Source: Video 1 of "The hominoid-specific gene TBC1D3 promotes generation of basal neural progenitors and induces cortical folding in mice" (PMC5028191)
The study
The authors introduce the hominoid-specific gene TBC1D3, which mice lack, into the embryonic mouse cerebral cortex and examine neural progenitors, including outer radial glia (oRG), and cortical development.

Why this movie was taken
It is the control. ICR mouse embryos were electroporated in utero at E13.5 with the vehicle plasmid, without TBC1D3; per the methods this is pCAGGS-IRES-EGFP, so green marks electroporated cells and their progeny. At E14.5 brains were cut into 300 µm slices, cultured, and imaged from 2–3 h later by confocal microscopy (10x objective, zoom x2). The methods give one image every 20 min for 14 h; no clock is visible in the frames seen, and the file may repeat or hold images. One panel. White arrows mark cells the authors identify as oRGs before division; cyan and red arrowheads mark daughter cells towards the pial and ventricular surface, respectively. The arrowhead positions suggest the pial side is up. Scale bar 50 µm.

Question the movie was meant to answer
How do labelled progenitors, in particular the marked cells, behave over time in control slices?

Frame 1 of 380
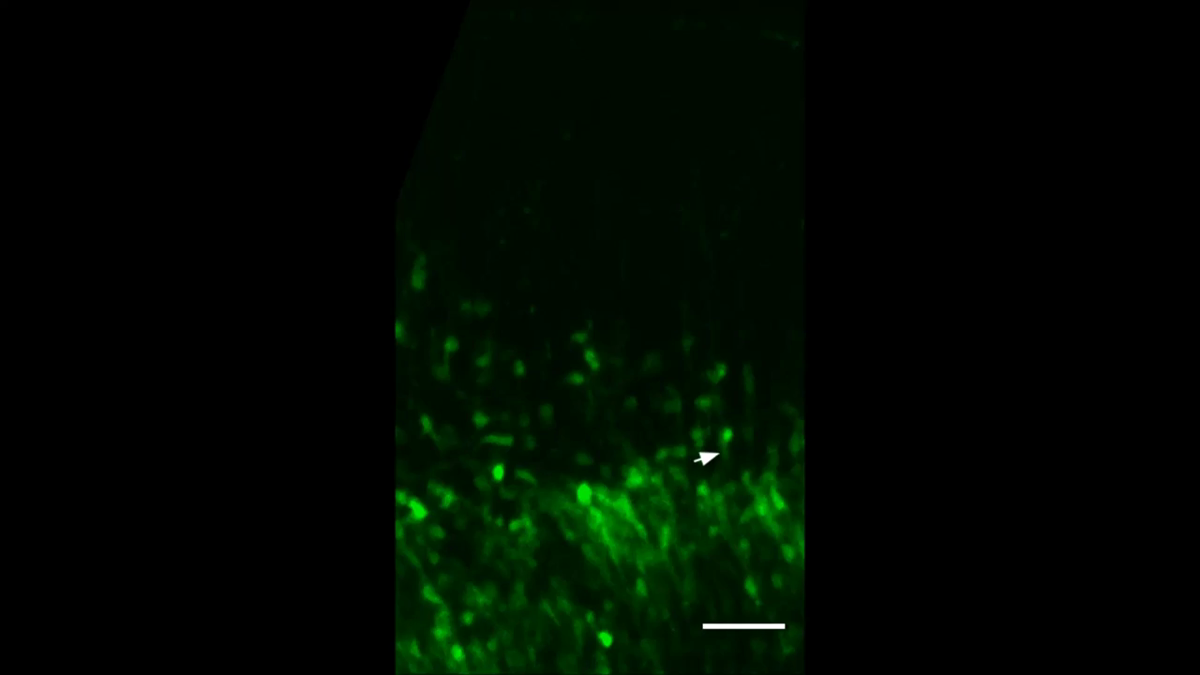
The embryonic mouse cortical wall is caught about a day after its progenitors took up the EGFP plasmid, as they and their descendants spread from the germinal layers toward the pia. Radial glia normally line the ventricle, divide at its surface and send a long fibre to the pia. Their daughters include intermediate progenitors, which usually divide once more away from the ventricle, and neurons that migrate outward. A few become oRGs, which leave the ventricular surface but typically keep a fibre toward the pia. In other studies, oRGs are rare in mouse and abundant in human, and their soma often jumps pialward just before division [PMC7892903]. Without TBC1D3, this slice gives the baseline for that behaviour.

EGFP-positive cells crowd the deeper tissue, probably the ventricular and subventricular zones, where many are elongated and roughly radially aligned. Scattered, mostly compact cells lie above them, and the pial-side tissue is nearly unlabelled, so few descendants have moved far out. The marked cell sits just above the crowded band, but the arrow touches faint material on the ventricular side of a small bright soma. It may mean that soma, with the faint part as its ventricular process, or a dimmer cell beneath it. No pial fibre is resolved, so oRG identity rests on the authors' call. No division is visible yet.

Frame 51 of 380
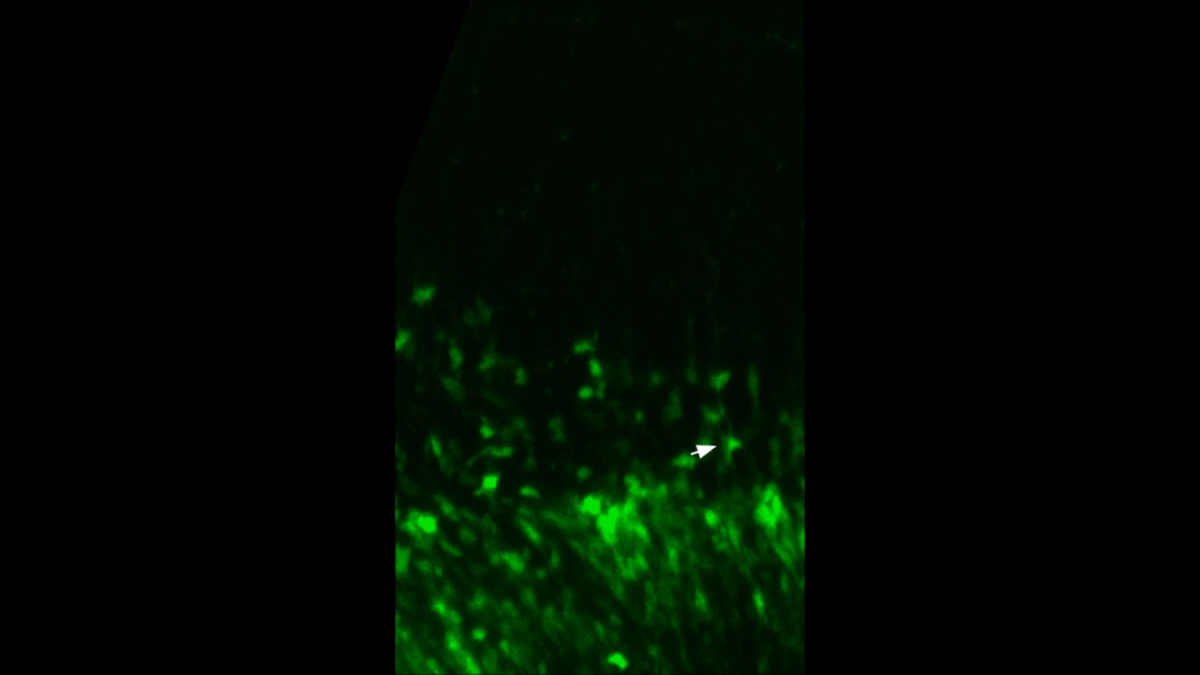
The marked progenitor has not visibly divided or jumped toward the pia. The bright soma beside the arrow shifts about 5 µm ventricularly, much as the crowded band does, which points to slice drift rather than translocation. It changes from compact to angular, and a thin process now links it to a bright cell on its pial side. The arrow, which steps about 4 µm pialward, still touches dimmer material against its ventricular flank, so two overlapping cells remain possible. Faint radial fibres now show above nearby cells, but I cannot trace one to the marked cell.

Around it, the scattered cells remodel more than they travel. One transverse cell draws out a long curved process, and a bright soma just above the crowded band becomes irregular with short projections. In other work, newborn neurons pass through a multipolar phase of extending and retracting processes before radial migration [PMC4231986], which would explain the little net outward movement.

The outermost bright cell probably divides. It loses its pialward extension, becomes fully round and brighter, and by the next image, nominally 20 minutes later, is broad and two-lobed across the radial axis. That fits mitotic rounding with daughters side by side, although the lobes never fully separate.

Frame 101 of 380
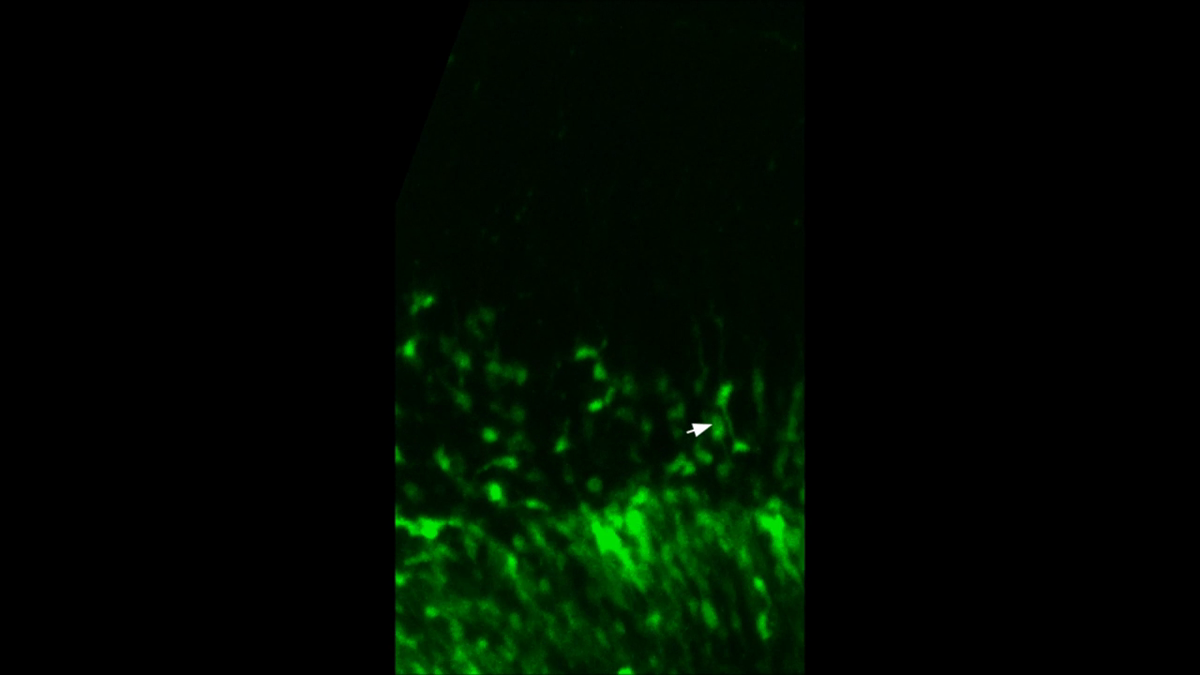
The marked progenitor is still undivided, but which cell is marked becomes uncertain. Between two images the white arrow steps about 13 µm pialward, from beside the angular soma to a dimmer, oval soma, while the angular soma stays put. One image earlier a dim streak joined the two positions, so a soma may have slid pialward, as in oRG somal translocation. Yet a dim, two-lobed profile already lay near the new position and a dim body remains near the old one, so the authors may simply be marking a neighbour. Once marked, the oval soma holds station and becomes somewhat clearer, with no resolved daughters.

The bright cell above it elongates radially, and the thin process linking it to the angular cell becomes thicker. This could be a multipolar cell turning bipolar, with a trailing process, or a radial progenitor. The process cannot safely be assigned to the marked cell.

Deep in the labelled tissue, one cell appears brightly rounded, broadens in the next image and is replaced by an elongated body, which suggests a mitosis. Just above the crowded band, other cells become lobed or put out short projections, and one at its edge extends bright tangential processes. Such remodelling probably reflects cytoskeletal exploration before radial migration, since net outward movement remains small.

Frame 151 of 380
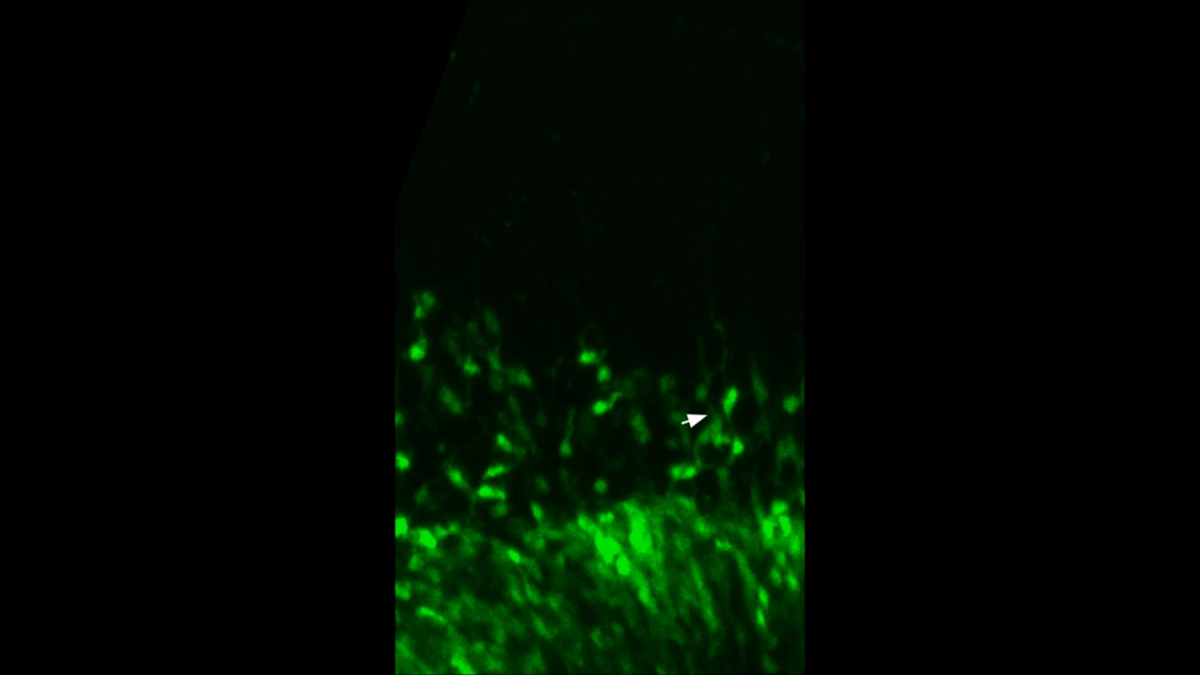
A scattered progenitor, about 70 µm beyond the crowded band, divides. Its dim elongated soma rounds up and brightens, then one image later, nominally 20 minutes, is replaced by two touching bodies stacked obliquely. They stay together and elongate rather than migrating apart. Its soma makes no large jump beforehand. An intermediate progenitor would behave this way; in the mouse, most progenitors dividing away from the ventricle are of that kind and yield two neurons [PMC4529158].

The marked progenitor is still undivided, but it reshapes in place: its oval soma becomes a broader, roughly triangular body tapering pialward, with short branches on its ventricular side. The arrow moves about 5 µm pialward, toward that taper, while most of the soma stays put, so this looks more like process remodelling than somal translocation. It does not round up. Overlap with neighbouring processes leaves its branches uncertain.

Elsewhere, a small cell above the crowded band lengthens its pial process while its soma barely moves, consistent with leading-process growth. The transverse cell has lost its long curved process and become compact, so that extension was transient.

In the crowded band, a bright elongated mass resolves into a larger body and a smaller round one on its ventricular side. This could be a division, but two overlapping cells separating would look the same.

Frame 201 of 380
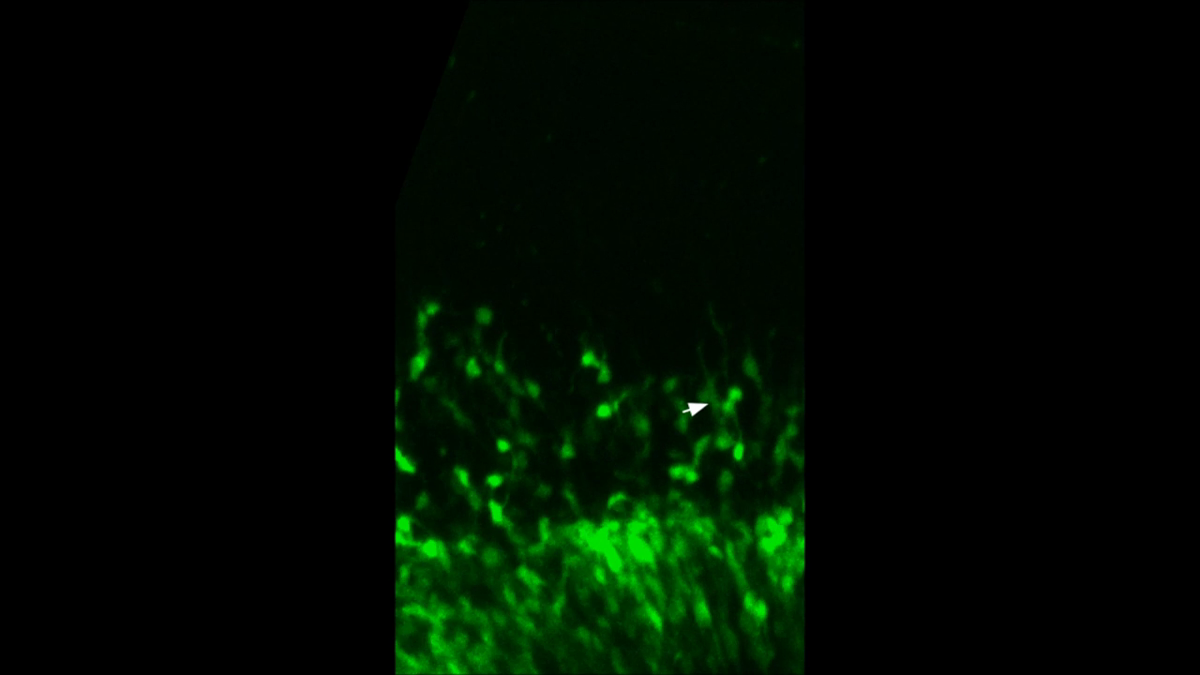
The marked progenitor is still undivided, and any translocation is slight: the arrow holds, then steps pialward late in the interval by less than about one soma length. A lobe now abuts the ventricular side of the bright cell above, while a compact soma stays near the old triangular body. A third profile matters too: a small dim soma at the base of a pial fibre, separate from the triangular body until now, blurs into the tissue at the arrow's new position. The marked soma may have slid up its pial process, the arrow may have passed to this fibre-bearing neighbour, or several overlapping cells may have separated. I cannot tell which, and none is evidence of mitosis.

Other scattered cells keep exploring without committing to radial migration. One transverse cell just above the crowded band becomes triangular, then radially aligned, and shifts slightly ventricularly, as multipolar cells can do. The cell whose pial process I read as a growing leading process has shortened it to a stub, so that extension was not sustained. A dim cell near the outer edge of the labelled zone rounds up and brightens, possibly before division.

The two bodies I suggested might be a division in the crowded band merge again into one elongated mass, which favours overlapping cells.

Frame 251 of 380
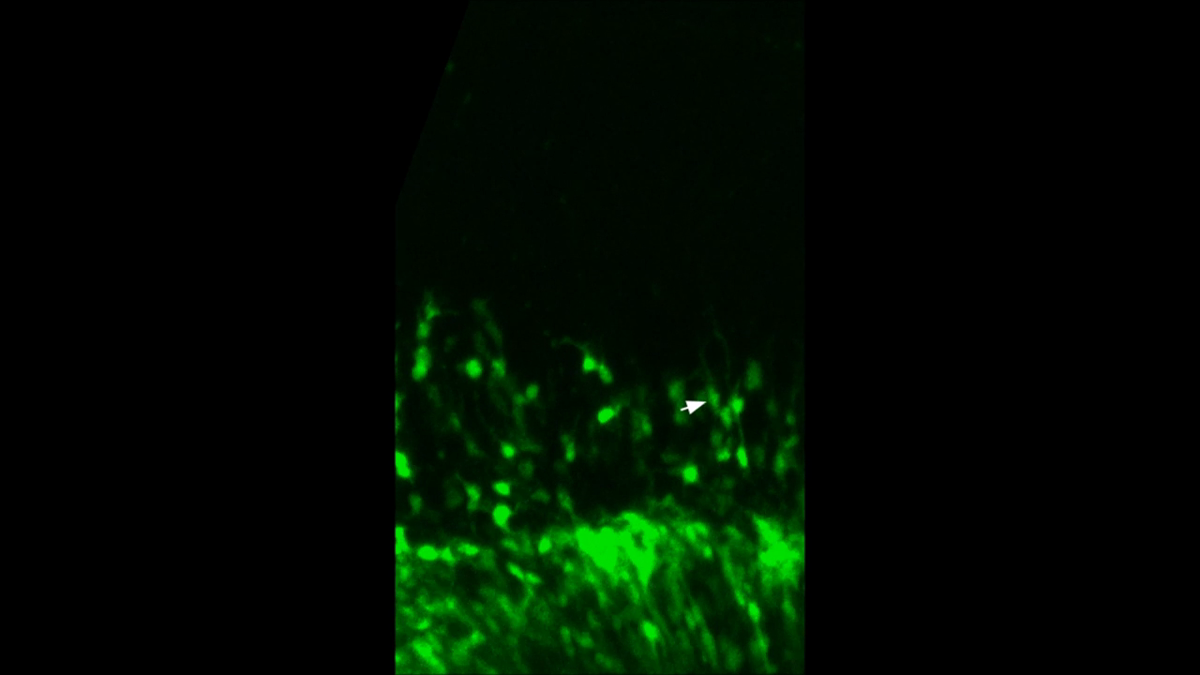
A scattered cell near the outer edge of the labelled zone has divided. The dim soma I saw rounding up lengthens radially by the next image, then resolves into two bodies, roughly stacked and about 17 µm apart by the end. Their orientation resembles that expected of an oRG, but no pial jump precedes it, and basal intermediate progenitors in mouse divide in nearly random orientations [PMC2398773].

The marked progenitor remains undivided, and its radial shape is now clearer. A slender, dim soma separates from its brighter neighbours. It is first the pialward half of a dumbbell-shaped streak, whose ventricular bulb parts from it by the next image, and then a more compact body at the base of a pial fibre that I can follow for about 40 µm. That fits an oRG-like cell. The bulb is probably an overlapping cell, though an unmarked split cannot be excluded. The arrow steps about 7 µm pialward early, then settles back as surrounding cells drift ventricularly, leaving at most a small relative advance.

Nearby, two touching bodies above the crowded band become one lobed cell, briefly show a process, then end compact and round. Another scattered cell farther out becomes round and bright at the end, as before mitosis. One of a bright pair extends a long, curved process late in the interval, probably exploratory outgrowth, while its soma barely advances.

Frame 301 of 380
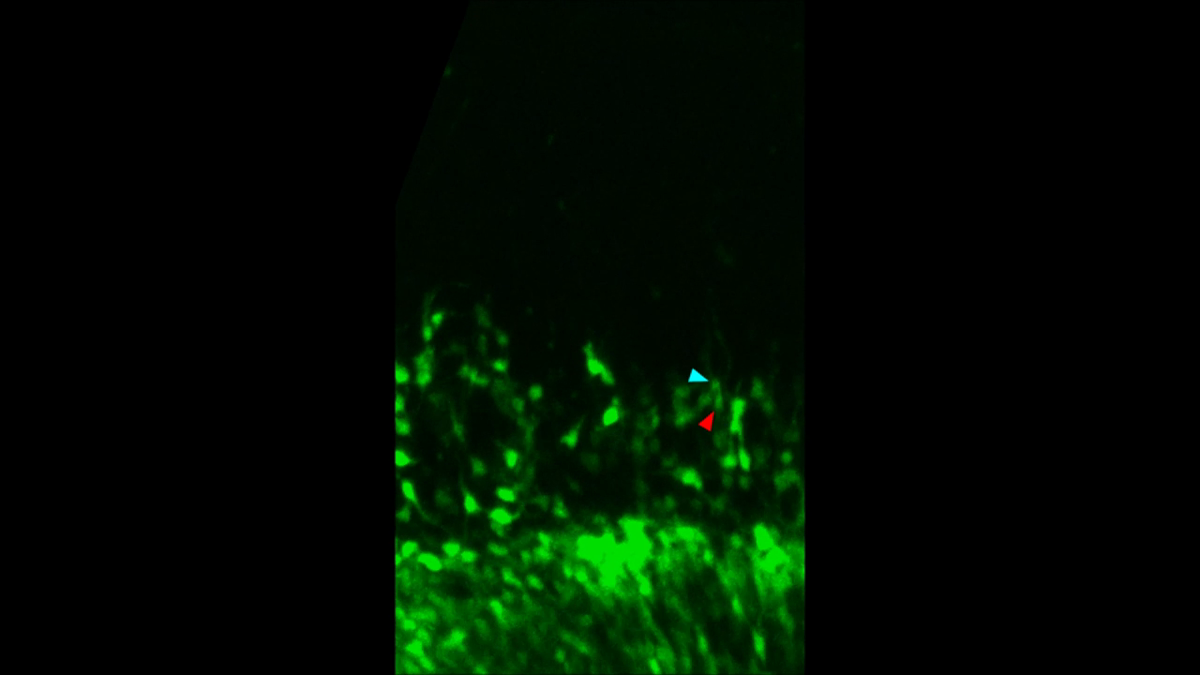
The marked progenitor has now divided, by the authors' reading: between the last two images the white arrow gives way to paired arrowheads. Early in the interval its soma briefly becomes compact and brighter, a possible mitotic rounding, then lengthens into a slender radial bar. Two weak maxima appear in that bar about 40 minutes before the arrowheads, so the split may precede the marking. It ends as two faint, closely apposed bodies about 9 µm apart along the radial axis. If they are sisters, the cleavage plane was near-parallel to the ventricular surface. No pialward jump precedes this, and overlap with neighbours remains possible. EGFP cannot tell their fates.

Farther out, a scattered cell that had become round and bright splits within one image into two touching bodies about 9 µm apart, a clearer division and again without a jump.

Just above the crowded band, several cells polarise: one grows a pial process and becomes spindle-shaped, another becomes triangular with a pial tip. This fits a multipolar-to-bipolar transition, but their somata barely advance. The long curved process farther out has retracted, supporting exploratory outgrowth. At the edge of the imaged field, a cell with a long ventricular process begins moving its soma along it, toward the ventricle.

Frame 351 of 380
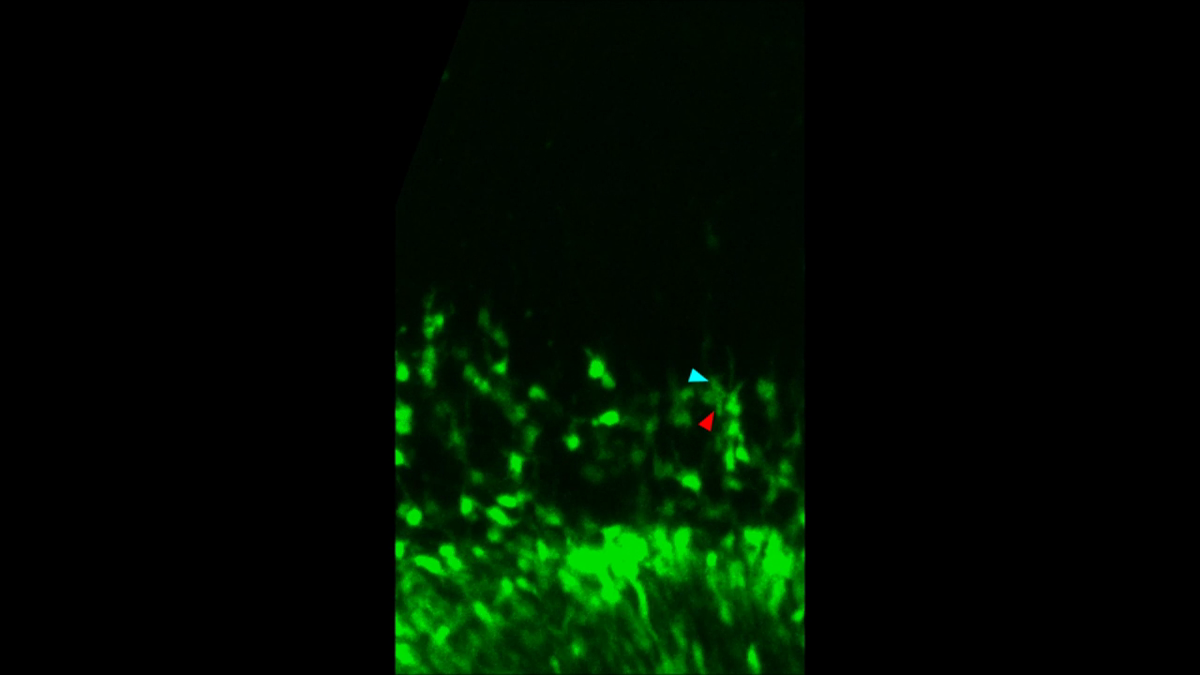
The putative daughters become clearest just after the marked split, then blur again. One image in, a dark gap separates two small bodies about 10 µm apart, strengthening the case that one cell divided. Over the next hour the gap fills as the pial-side body broadens into a dim neighbour, while the bright neighbour on the other side sprouts faint processes in a V. Their centres stay about 10 µm apart and the arrowheads hold position, so neither daughter migrates. A faint fibre still rises from near the pial-side body, as it would if that daughter kept the parent's fibre, though I cannot join them securely.

The cells I read as becoming bipolar did not stay that way. The spindle-shaped cell above the crowded band shortens its pial process, and the triangular cell rounds up in place without visible daughters, so their polarity was probably transient.

The cell at the edge of the imaged field completes its ventricular step. Its soma has moved about 24 µm over two images, nominally 40 minutes, along the line of its process, then stops and becomes compact as the process thins from view. This resembles nucleokinesis, with the nucleus pulled into a leading process, and far exceeds the drift of its neighbours. Multipolar cells can move toward the ventricle in this way [PMC4231986].

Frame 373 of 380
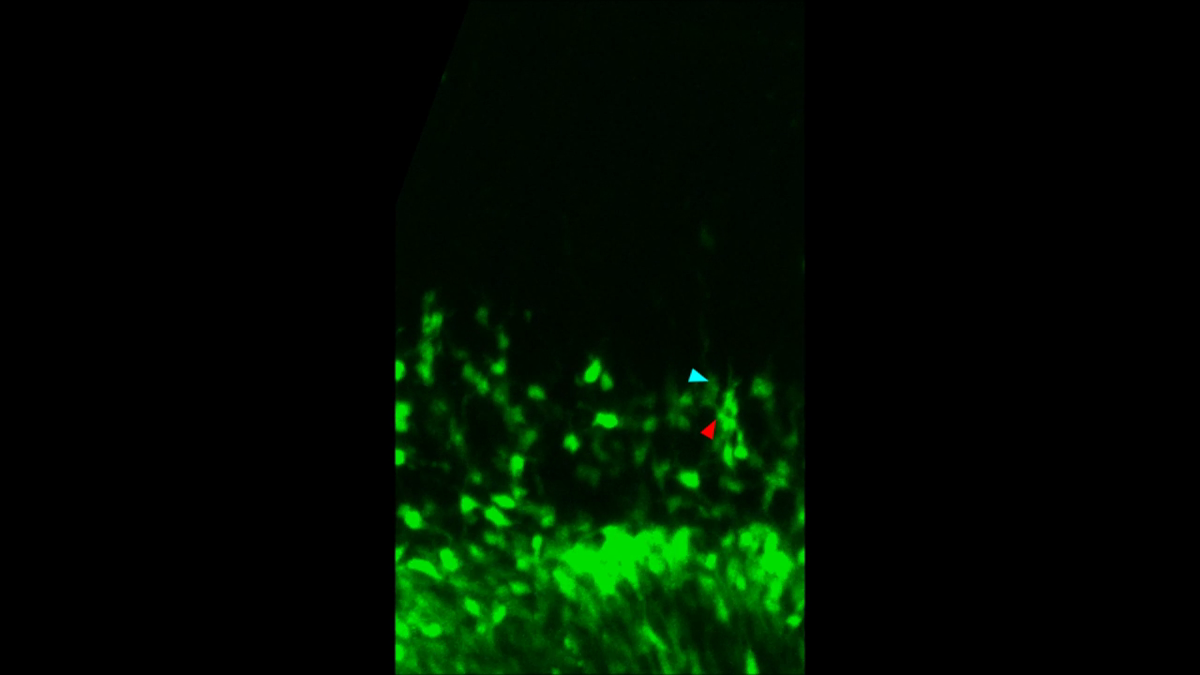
The putative daughters appear to move apart. The ventricular arrowhead steps about 5 µm toward the ventricle while the pial one holds, and the distance between the marked bodies grows from about 10 to perhaps 17 µm. The pial-side body narrows and then dims at its old position. The ventricular body now lies against the bright column of cells, so its displacement could be real movement or a change in overlap. The pair is harder to follow than just after the split, and neither daughter migrates far.

A transverse cell above the crowded band shows clearer remodelling: the small swelling on its short process is replaced by a two-lobed body, then by one broader soma. Its cytoplasm or nucleus has probably moved into the process, although a division cannot be excluded.

A thick process descending from the crowded band thins with a swelling farther ventricularly, then disappears, leaving a radial streak deeper still. This could be a soma moving along its process toward the ventricle, but focus drift could also explain it.

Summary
Radial glia normally divide at the ventricle. Their daughters renew the progenitor pool, amplify it farther out, or become neurons that pass through a multipolar phase before migrating pialward. Here EGFP marks electroporated cells and their descendants but not their identity. The file holds 38 images for ten frames each; at the stated 20 min per image it spans about 12.3 h.

Through about 8.3 h (frame 251), the marked cell stayed undivided. At about 2.3 h (frame 71) the arrow stepped 13 µm to a more pial soma, perhaps another cell. It then advanced in small steps against the ventricular drift of the tissue, while the marked soma changed from oval to triangular to slender and radial, at the base of a pial fibre. It was briefly compact and bright at about 8.7 h (frame 261), and paired arrowheads appeared at 10 h (frame 301). Two bodies, clearest at frame 311, stayed about 10 µm apart until frame 351 and were perhaps 17 µm apart at the end.

Other scattered cells also divided in place, while many extended and retracted processes with little sustained outward migration. The crowded band became roughly twice as bright, through EGFP accumulation, cell crowding or focus change, and the pial-side tissue remained nearly unlabelled.

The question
Partly. In this control slice, one marked progenitor stays above the crowded germinal band, becomes radially slender and, by the authors' marking, divides once between the images at frames 291 and 301. The daughters lie along the radial axis and stay near the division site. After frame 71 the arrow advances about 17 µm over some 7 h, in steps of no more than about 7 µm, so no abrupt jump immediately precedes division. The 13 µm step at frame 71 could be a translocation or a change of cell. At least three unmarked cells above the band round up and then resolve into pairs (frames 111–121, 201–251 and 251–261), and a fourth probably does (frames 31–41), none after a large jump. The movie does not establish oRG identity, daughter fate or oRG frequency, and cannot by itself show an effect of TBC1D3.

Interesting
1. Several divisions occur about 70–125 µm beyond the crowded band, with daughters staying close (frames 111–261). These are probably intermediate progenitors, the usual basal progenitor in mouse [PMC4529158], although two pairs are not far from radially stacked. I am confident of the divisions, less of cell type. Staining the imaged pairs for Tbr2, Sox2 and Pax6 would test this.

2. Several cells grew pial processes, then shortened them or rounded up (frames 151–201 and 301–351). Young neurons may try out polarity before committing to migrate, as multipolar cells extend and retract processes elsewhere [PMC4231986]. I am fairly sure of the remodelling, less of cell type. Sparse labelling with a centrosome marker, followed by NeuroD1 staining, would test this.

3. One soma at the edge of the imaged field moved about 24 µm toward the ventricle in some 40 min, along its process, and then stopped (frames 291–311). This could be nucleokinesis in a multipolar cell, or an interneuron-like route if it is not locally born. I am fairly sure of the movement, but not of the cell type. Nuclear and membrane labels imaged in z-stacks could test it.

